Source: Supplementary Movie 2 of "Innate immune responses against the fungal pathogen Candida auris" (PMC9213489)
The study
The authors compare how two yeast species that infect humans, Candida auris (strain BJCA001) and Candida albicans (strain SC5314), interact with host cells in culture and in mice, and examine the structure of their cell walls.

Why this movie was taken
It belongs to a set in which live fungal cells of one species are filmed together with a human epithelial or endothelial cell line. Here C. albicans is co-incubated with Caco-2, a human colorectal adenocarcinoma (gut epithelial) line; a companion movie shows C. auris with the same line. Single panel, greyscale transmitted light; no fluorescent marker is described, and no label, clock or scale bar is seen in the frames checked. The recording covers 5 h in 300 frames, about 1 min per frame (20 frames per second; 1 s of video is 20 min). The general live-imaging method gives a 63x or 100x magnification; which was used here is not stated.

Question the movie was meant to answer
How do C. albicans and Caco-2 cells behave when kept together, and are fungal cells taken up by the Caco-2 cells?

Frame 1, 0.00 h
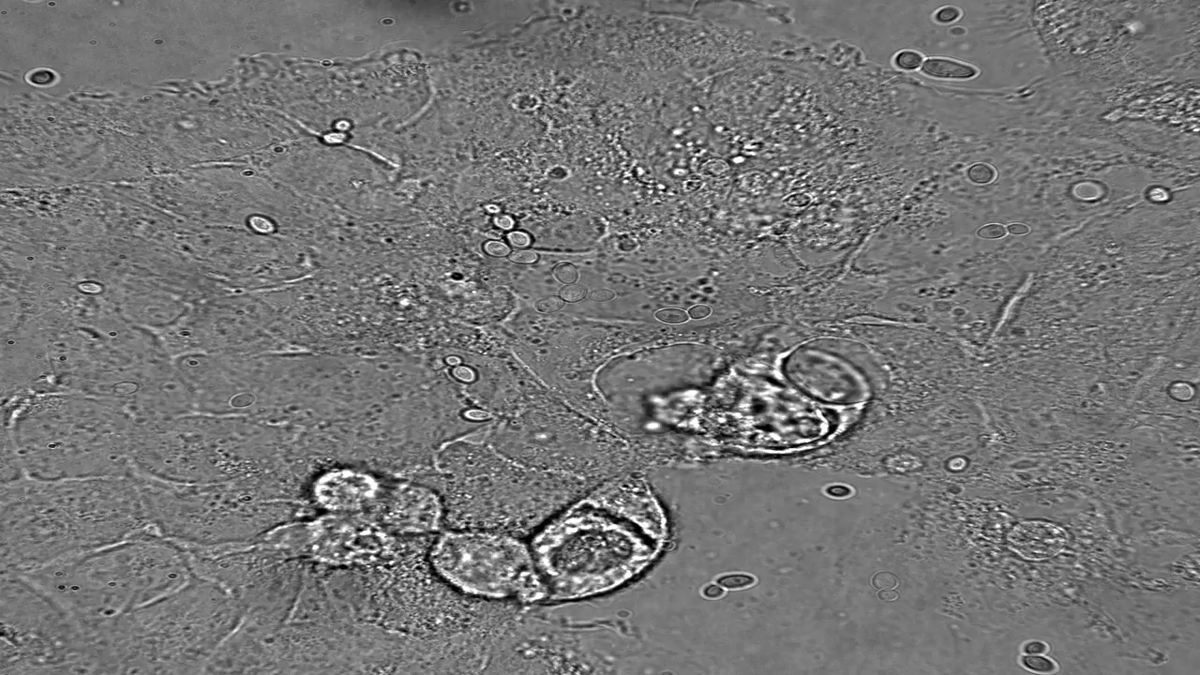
Two partners share this dish: a patchy sheet of Caco-2 gut epithelial cells and *C. albicans* seeded onto it. Caco-2 cells normally join into a barrier, held together by E-cadherin junctions, and are not professional phagocytes. *C. albicans* is known from other work to switch from budding yeast to hyphae in warm, serum-containing medium. Hyphae carry adhesins such as Als3, which can bind E-cadherin and induce endocytosis, but they can also push into host cells by tip growth; in earlier studies of Caco-2, active penetration predominated. The movie therefore tests whether the fungus is taken up, forces its way in, or simply grows over the cells.

At the start the fungus is still yeast: smooth ovals, single, budded or in small clusters, with no clear germ tubes. Most Caco-2 cells are spread thin, with granular cytoplasm and fine ridges probably marking borders or membrane folds, so these lines should not be read as hyphae. The sheet has open gaps, and a few cells are rounded and piled up, some with large, clear, vacuole-like compartments; these may be stressed, dying or loosely attached. Yeasts lie over both cells and bare substrate. Their differing contrast probably reflects focal height, so overlap alone does not show uptake.

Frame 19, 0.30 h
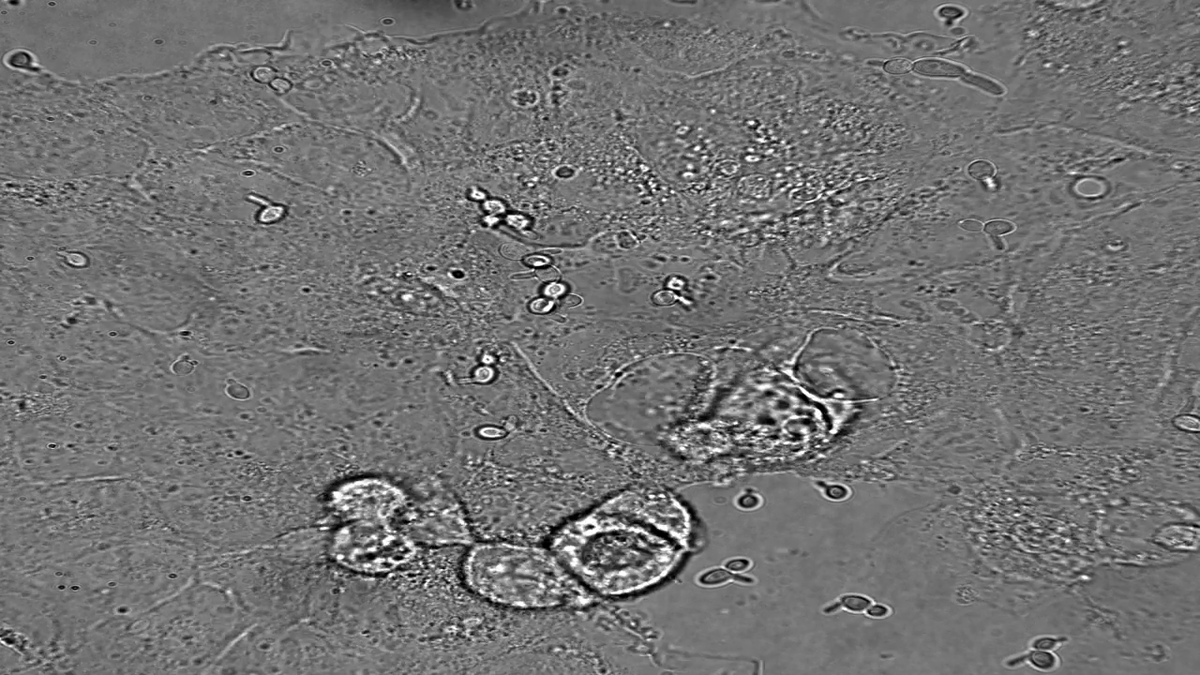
*C. albicans* has begun the yeast-to-hypha switch. Within about 10–15 minutes, smooth ovals start to push out narrow, parallel-sided tubes, and by now many carry one, mostly no longer than the yeast itself. Both mothers and attached buds germinate, and the already elongated cell near the upper gap has a much longer extension. Yeasts on bare substrate germinate alongside those over Caco-2 cells, so epithelial contact is not required. The trigger is probably the warm medium, acting through Ras1–cAMP–PKA and Efg1, which in other work polarises actin and secretion to one tip and turns on hyphal adhesins such as Als3.

The Caco-2 sheet is still motile: its ragged upper margin has smoothed and crept outward, and its folds have rearranged. The rounded cells remain, shifting slightly toward the lower gap. Several yeasts have changed position or focus, so they are probably not yet firmly anchored, and no engulfment or penetration is evident.

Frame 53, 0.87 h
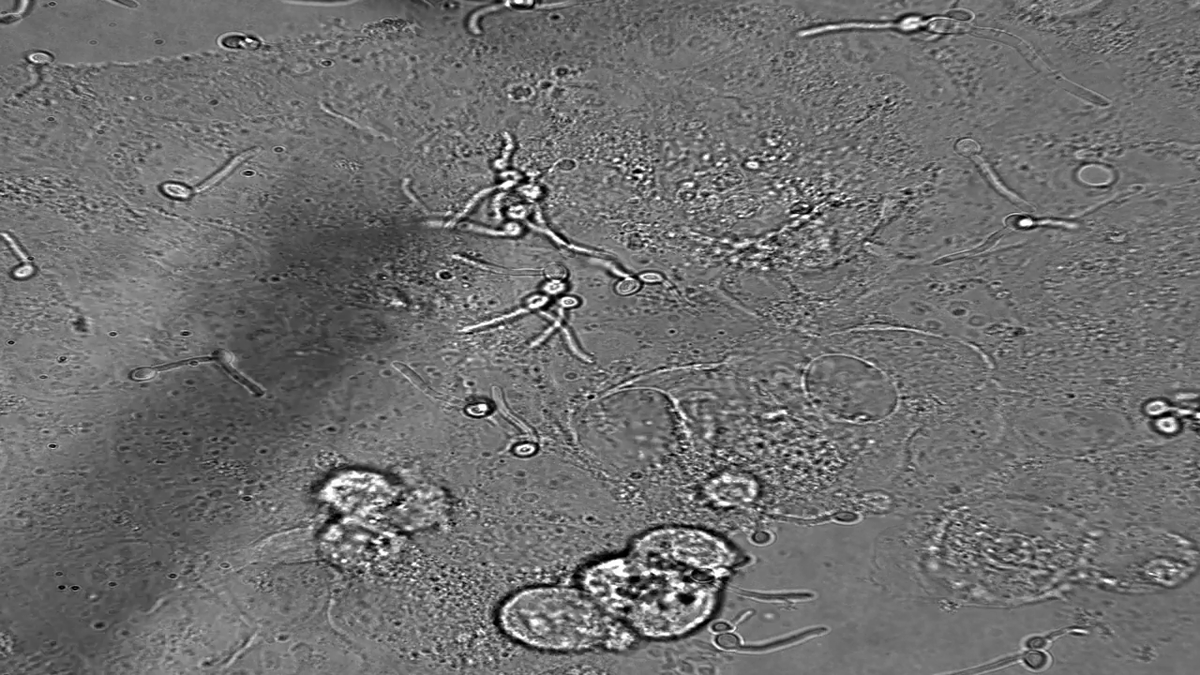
*C. albicans* is now in sustained hyphal growth: most germ tubes have lengthened to several yeast lengths at near-constant width, as expected when secretion stays focused on one tip. Clustered yeasts radiate hyphae in different directions, with no common aim at the Caco-2 cells.

Attachment seems to be starting at the tips. Over the sheet beside the smaller rounded group, two germinating yeasts drift until about 0.6 h, then their tips stay nearly still while one mother swings around and the other is pushed backward. Hyphal adhesins such as Als3 probably hold the tips, though snagging or early penetration would look similar. A yeast in the lower gap likewise drifts up to the larger rounded group and stays.

That rounded Caco-2 group has shifted further into the gap and, from about 0.5 h, slides over a neighbouring budded yeast until only its germ tubes project. This covering does not establish uptake. The vacuolated cell above has flattened from a refractile pile into the sheet, leaving a small rounded protrusion, but the sheet remains largely intact.

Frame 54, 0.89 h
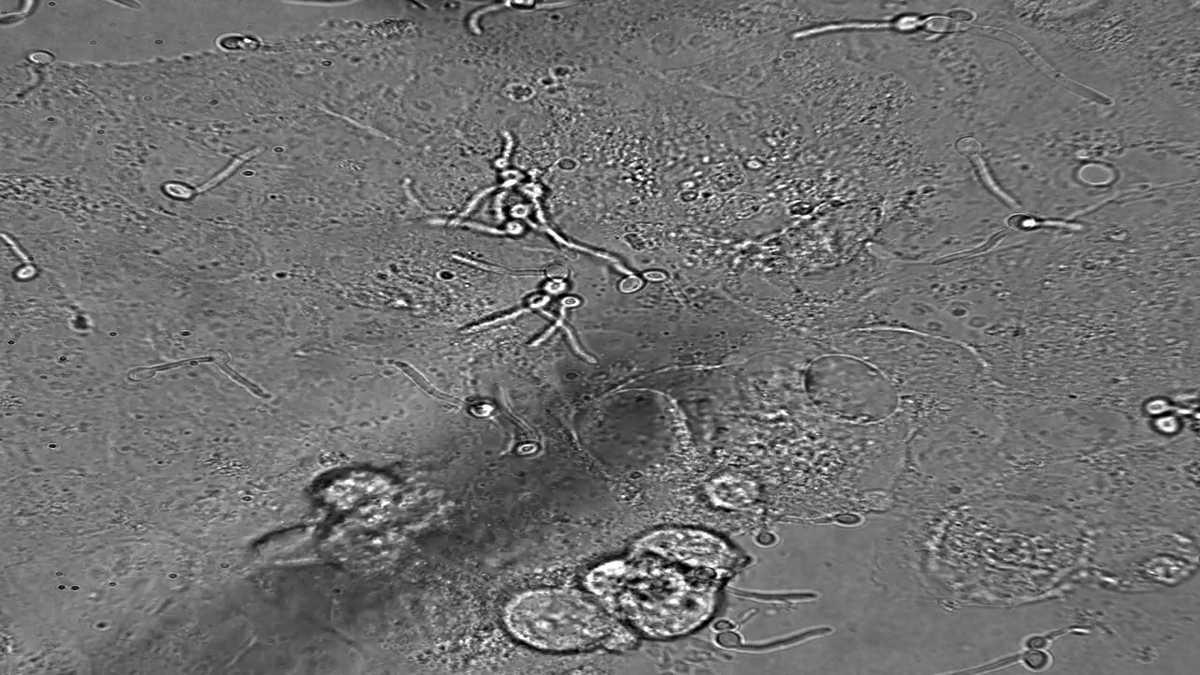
Over about a minute the co-culture barely changes. *C. albicans* keeps the same germinated cells in the same places, and any tip advance is too small to separate from frame-to-frame flicker, as expected for growth of a fraction of a micrometre per minute. The two germinated yeasts near the smaller rounded Caco-2 group stay put, which is compatible with the tip attachment proposed earlier but too brief to test it.

That Caco-2 group seems to lose its crisp outline, and the membrane fold beside it darkens. A broad, out-of-focus shadow is crossing it, probably from something above the sheet distorting the light, so this is not evidence of lysis or detachment. The larger rounded group and the vacuolated cell keep their outlines, and no new uptake or penetration is apparent.

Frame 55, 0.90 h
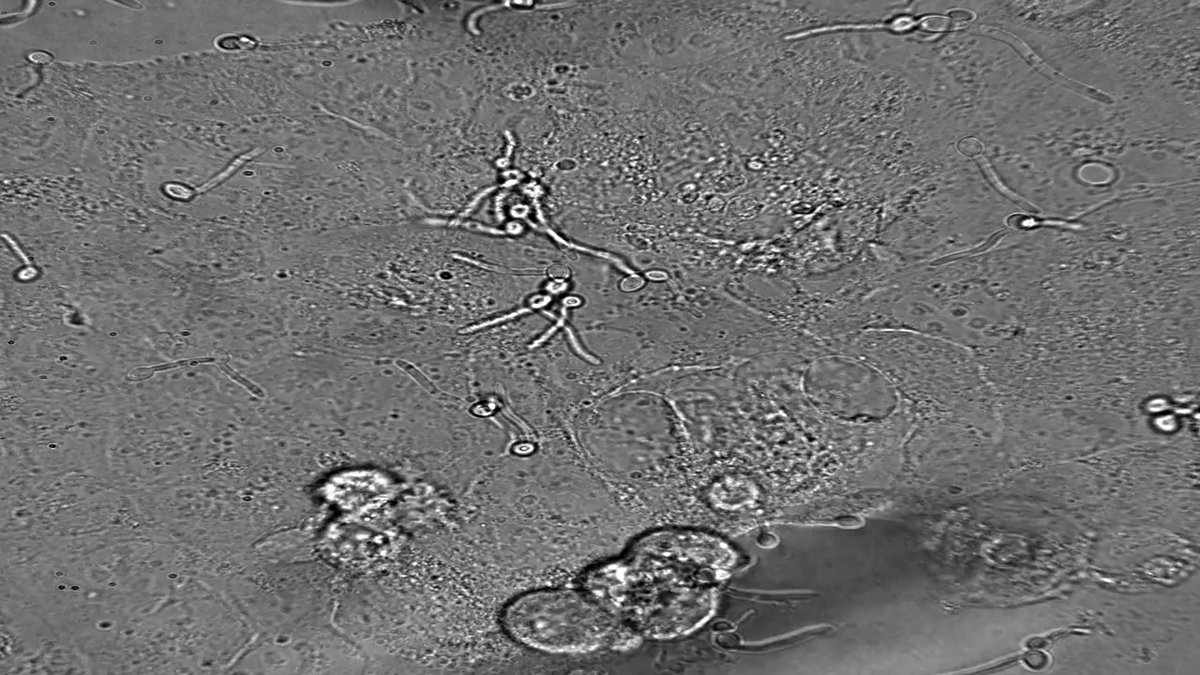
The smaller rounded Caco-2 group is intact: its crisp outline and granular interior return within about a minute, and the neighbouring fold loses its darkening, as the out-of-focus shadow moves off toward the lower gap. Lysed cells would not recover their borders like this, so the recovery supports the earlier reading that something drifting above the sheet distorted the light. It does not show that these rounded cells are healthy, only that they did not rupture or detach.

*C. albicans* shows no resolvable growth over this interval. The clustered hyphae keep their arrangement, and the two germinated yeasts near that group shift only slightly, which fits tethering but does not distinguish adhesin binding from snagging or early penetration. Some hyphal walls look clearer or fainter, probably because focus changed slightly, so a fading tube should not be read as one entering a Caco-2 cell. No uptake is evident.

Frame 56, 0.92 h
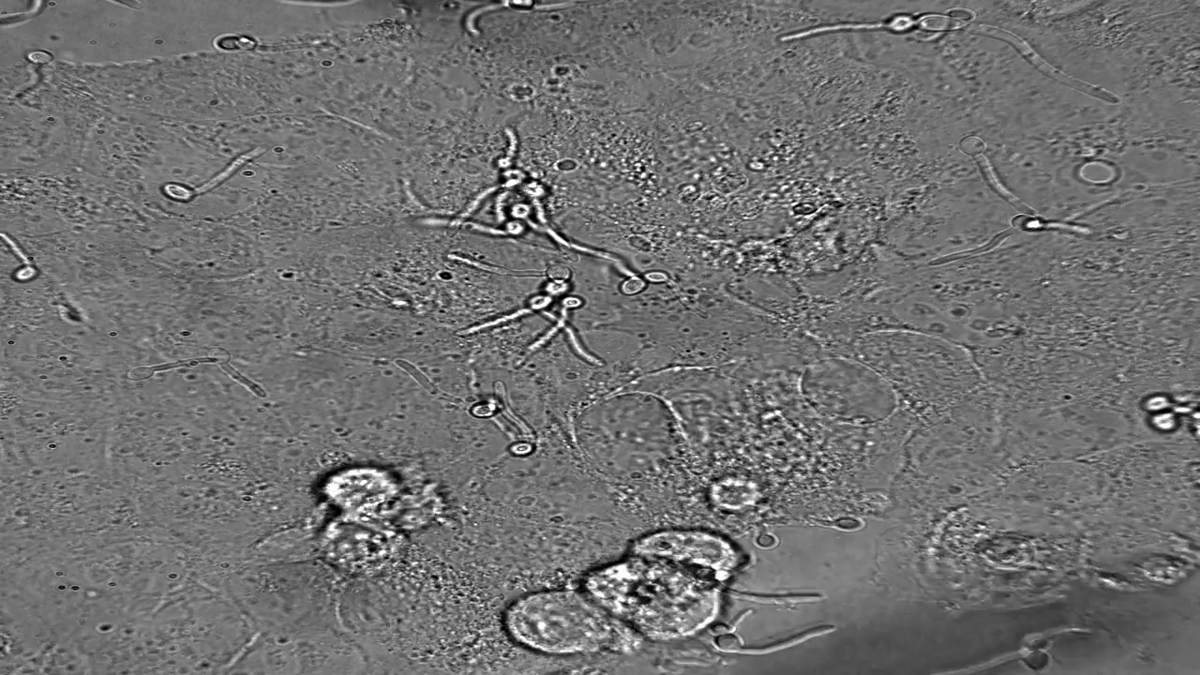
The co-culture is essentially unchanged over this minute. The Caco-2 cell bordering the lower gap is still spread and attached: its granular centre and a faint, thin margin facing the gap come into view as the drifting shadow moves further off. That margin was probably hidden before, so it should not be read as a new lamellipodium or as movement toward the fungus. The vacuolated cell keeps its large compartments. Their rims look softer, more likely from a slight focus change than from collapse.

*C. albicans* keeps its hyphae in place, including those projecting into the gap beside the larger rounded group. The tips shift by no more than the frame-to-frame flicker, so slow tip extension probably continues but cannot be measured here. The yeasts along the gap edge stay beside the epithelial margin, which shows contact but neither adhesin binding nor uptake.

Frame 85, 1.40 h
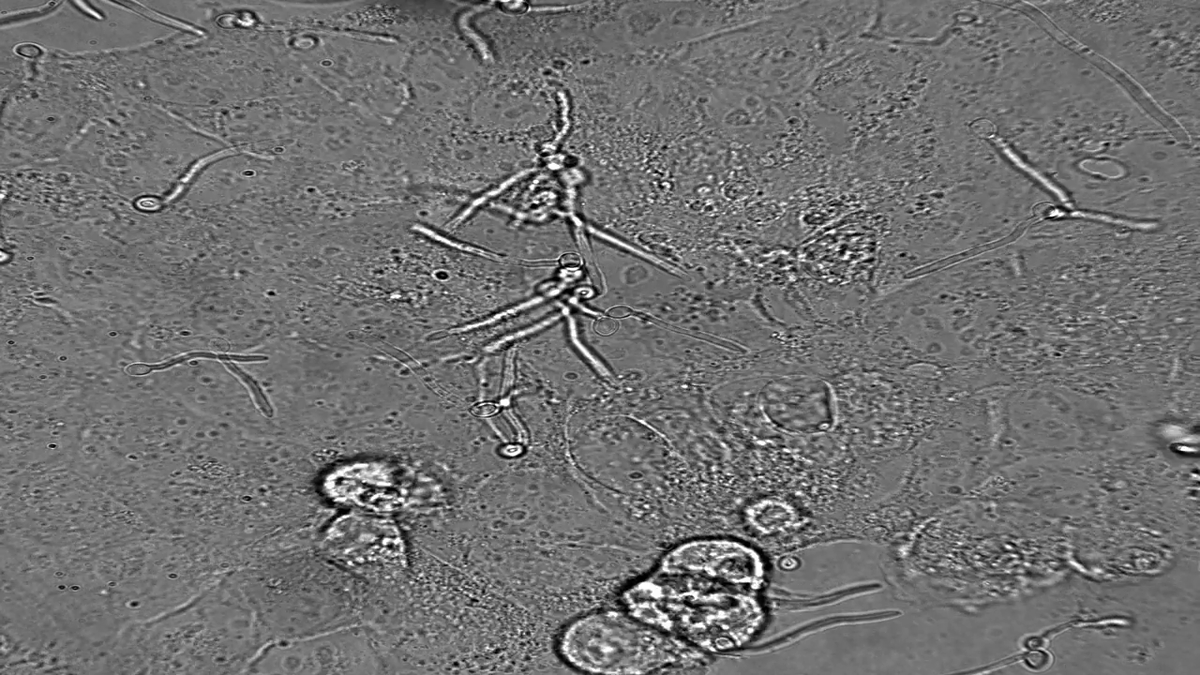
*C. albicans* hyphae keep lengthening, and whether the tip or the mother yeast moves depends on which end is held. In the lower gap, the mother beside the larger rounded group stays put while its hypha grows by more than half, so tip growth needs no epithelial contact. Over the sheet, the yeast pair below the upper cluster is displaced backward late in the interval while its faint tube's tip barely advances. Tip adhesion or early penetration could explain this. The pair near the smaller rounded group now extends tubes from nearly fixed mothers, which weakens the earlier tip-only tethering idea.

The Caco-2 margin along the lower gap creeps forward, and at about 1.0 h it passes a germinated yeast that had been sitting on it. The yeast loses much of its dark rim and remains as a weak oval inside the margin. The cell has probably spread over or around it, which makes it a candidate for uptake, but covering without internalisation would look the same.

The larger rounded group shifts farther into the gap and starts to overlap a hyphal mother. In the vacuolated cell, one compartment shrinks and shifts by about 1.2 h, then holds; these large ovals could instead be nuclei.

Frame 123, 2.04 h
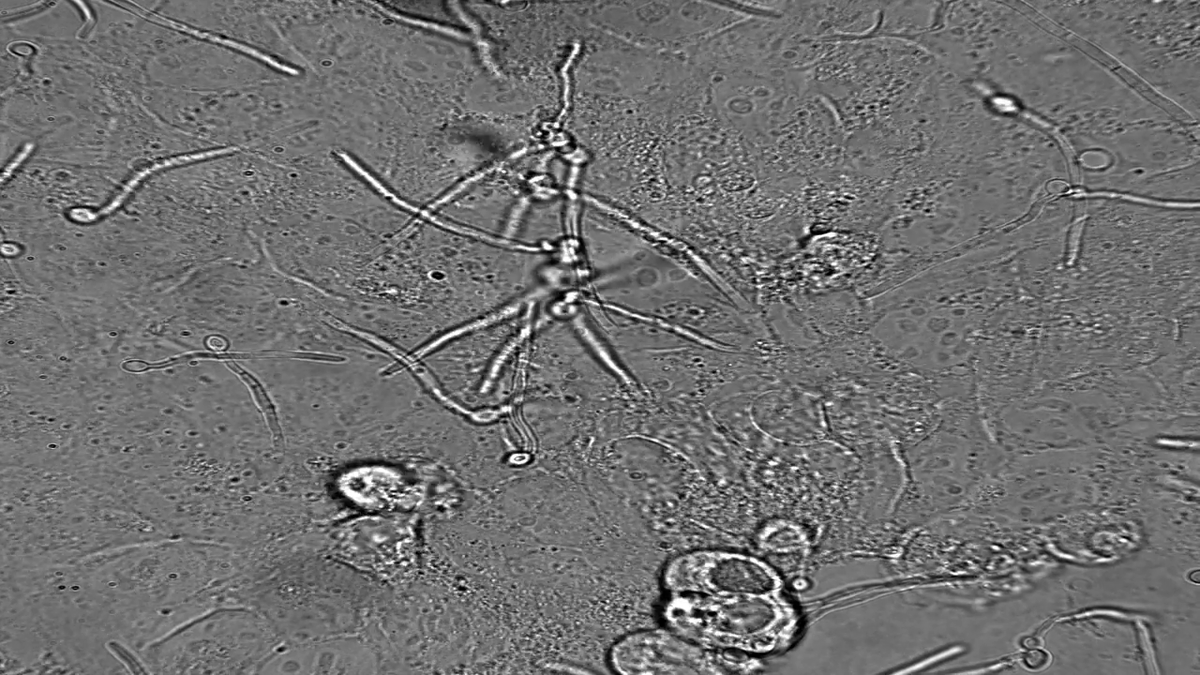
*C. albicans* keeps extending hyphae, and partly held tips turn some of that growth into recoil. Over the sheet at the far edge, one hypha's bright shaft ends at nearly the same place while a faint double-walled tube lengthens beyond it, and its mother is pushed backward, mostly after about 1.7 h. New wall is inserted at the apex, so this tip is advancing against resistance and is not simply fixed. Growth within or beneath the sheet could explain the faint part, but so could another focal depth. The pair below the upper cluster likewise backs into the cluster while its tip holds.

In the lower gap, two hyphae have reached the spread Caco-2 cell opposite, touching it by about 1.6 h and now overlapping its margin. That cell becomes narrower, though contact need not be the cause. The larger rounded group finishes covering the mother of one of these hyphae while the shafts still project, so this is covering rather than demonstrated uptake. Another granular Caco-2 cell near an advancing hypha has become more compact, possibly from stress, but the sheet largely persists.

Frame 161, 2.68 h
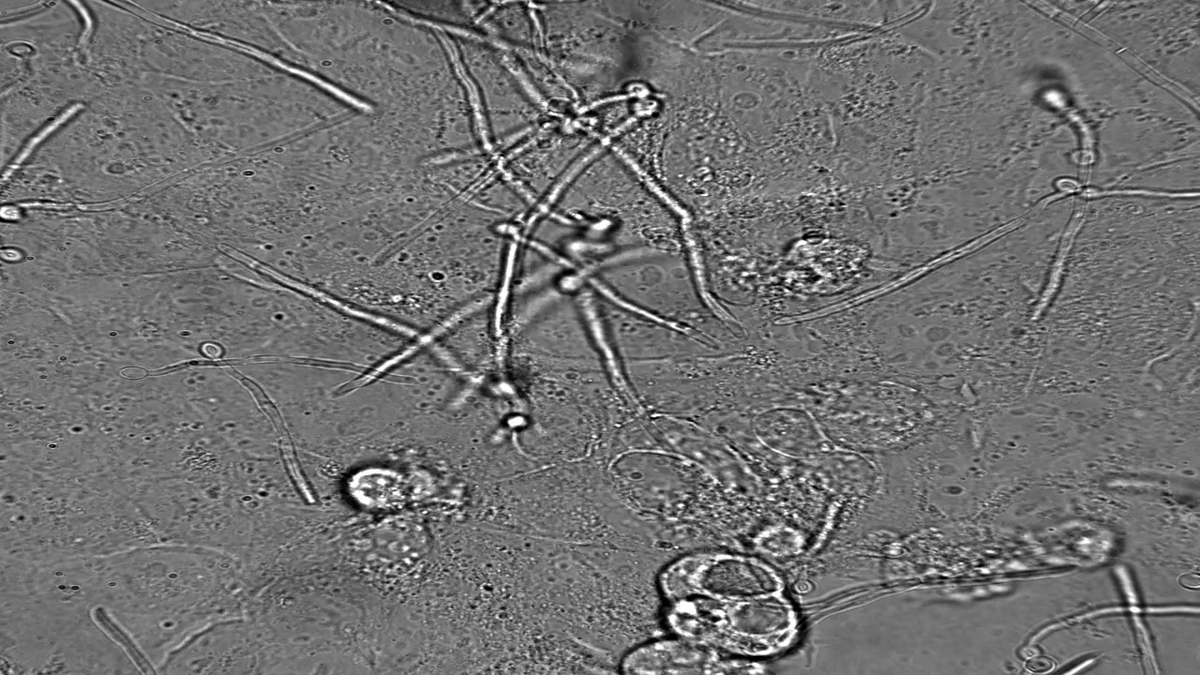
*C. albicans* hyphae now rearrange the central cluster mechanically. Two bright shafts over the Caco-2 sheet keep their distal ends nearly in place while their bases are pushed backward, and one develops a bend. Apical wall insertion against a held tip explains this. The branched group farther out instead extends tips from a nearly stationary mother.

The far-edge yeast slides backward while its hypha's faint tip stays almost still, so that tip now appears held. Between about 2.2 and 2.5 h the loss of contrast spreads back along the existing shaft toward the mother. Because older, previously sharp wall also fades, sinking or being overgrown by the sheet fits as well as tip penetration.

The lower cell of the smaller rounded Caco-2 group gradually loses its refractile edge and flattens. No hypha has reached it, so direct contact is not the cause; poor health, spreading or a diffusible factor could be. A hypha beside the small rounded protrusion lengthens onto the vacuolated cell. At the lower gap, a hypha runs along most of the spread cell's margin and another reaches its far end. That cell looks thicker and blunter, probably retracting.

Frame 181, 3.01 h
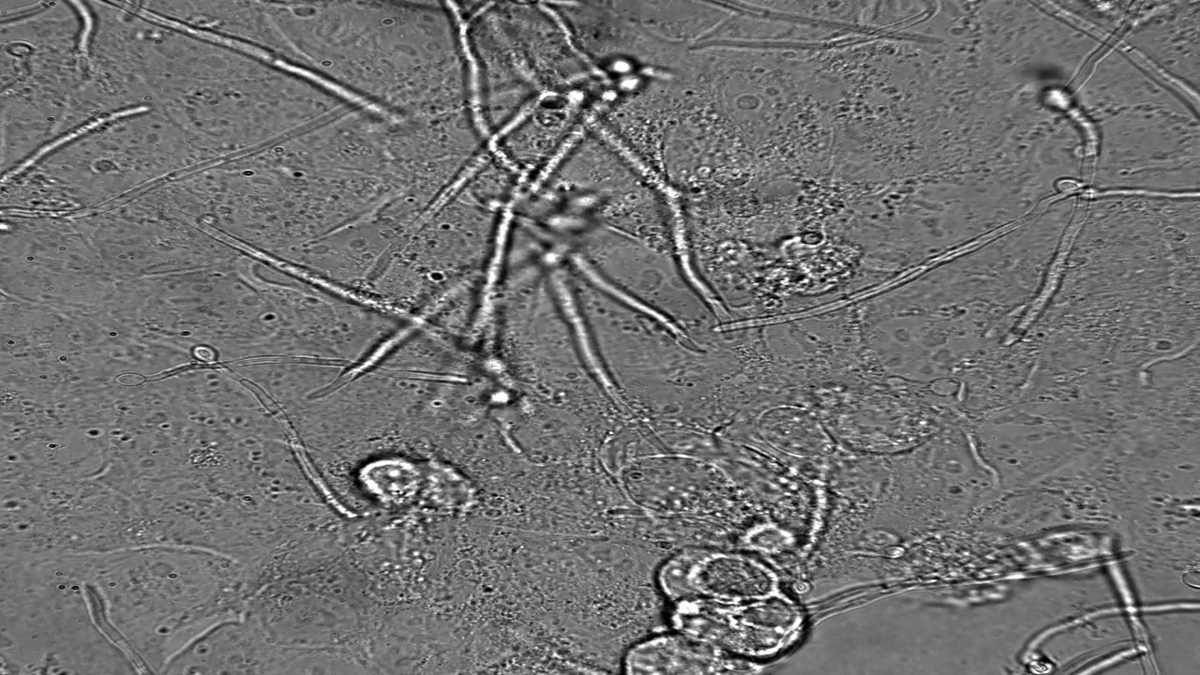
*C. albicans* keeps polarising growth to its tips, and separate colonies are now meeting. From its almost fixed mother, the branched group farther out extends one hypha by roughly two yeast diameters, reaching the central cluster's hyphal ends by about 2.9 h. Another filament becomes visible behind its upper yeast late on, either a new branch or one already there and now in focus. In the central cluster, the tips over the sheet shift little while the upper mothers are displaced backward, mainly after 2.9 h, again fitting apical growth against held ends.

The far-edge yeast is out of view while its faint shaft remains, which does not separate penetration from a difference in depth.

The lower cell of the smaller rounded Caco-2 group is reduced to scattered granules, through collapse or flattening into the sheet. A hypha arrives beside the group only as this finishes, so contact did not start it. The hypha lying over the vacuolated cell lengthens further, and two hyphae now meet at the gap cell's far end, whose rounded outline becomes angular, probably deformed by them. No engulfment is visible.

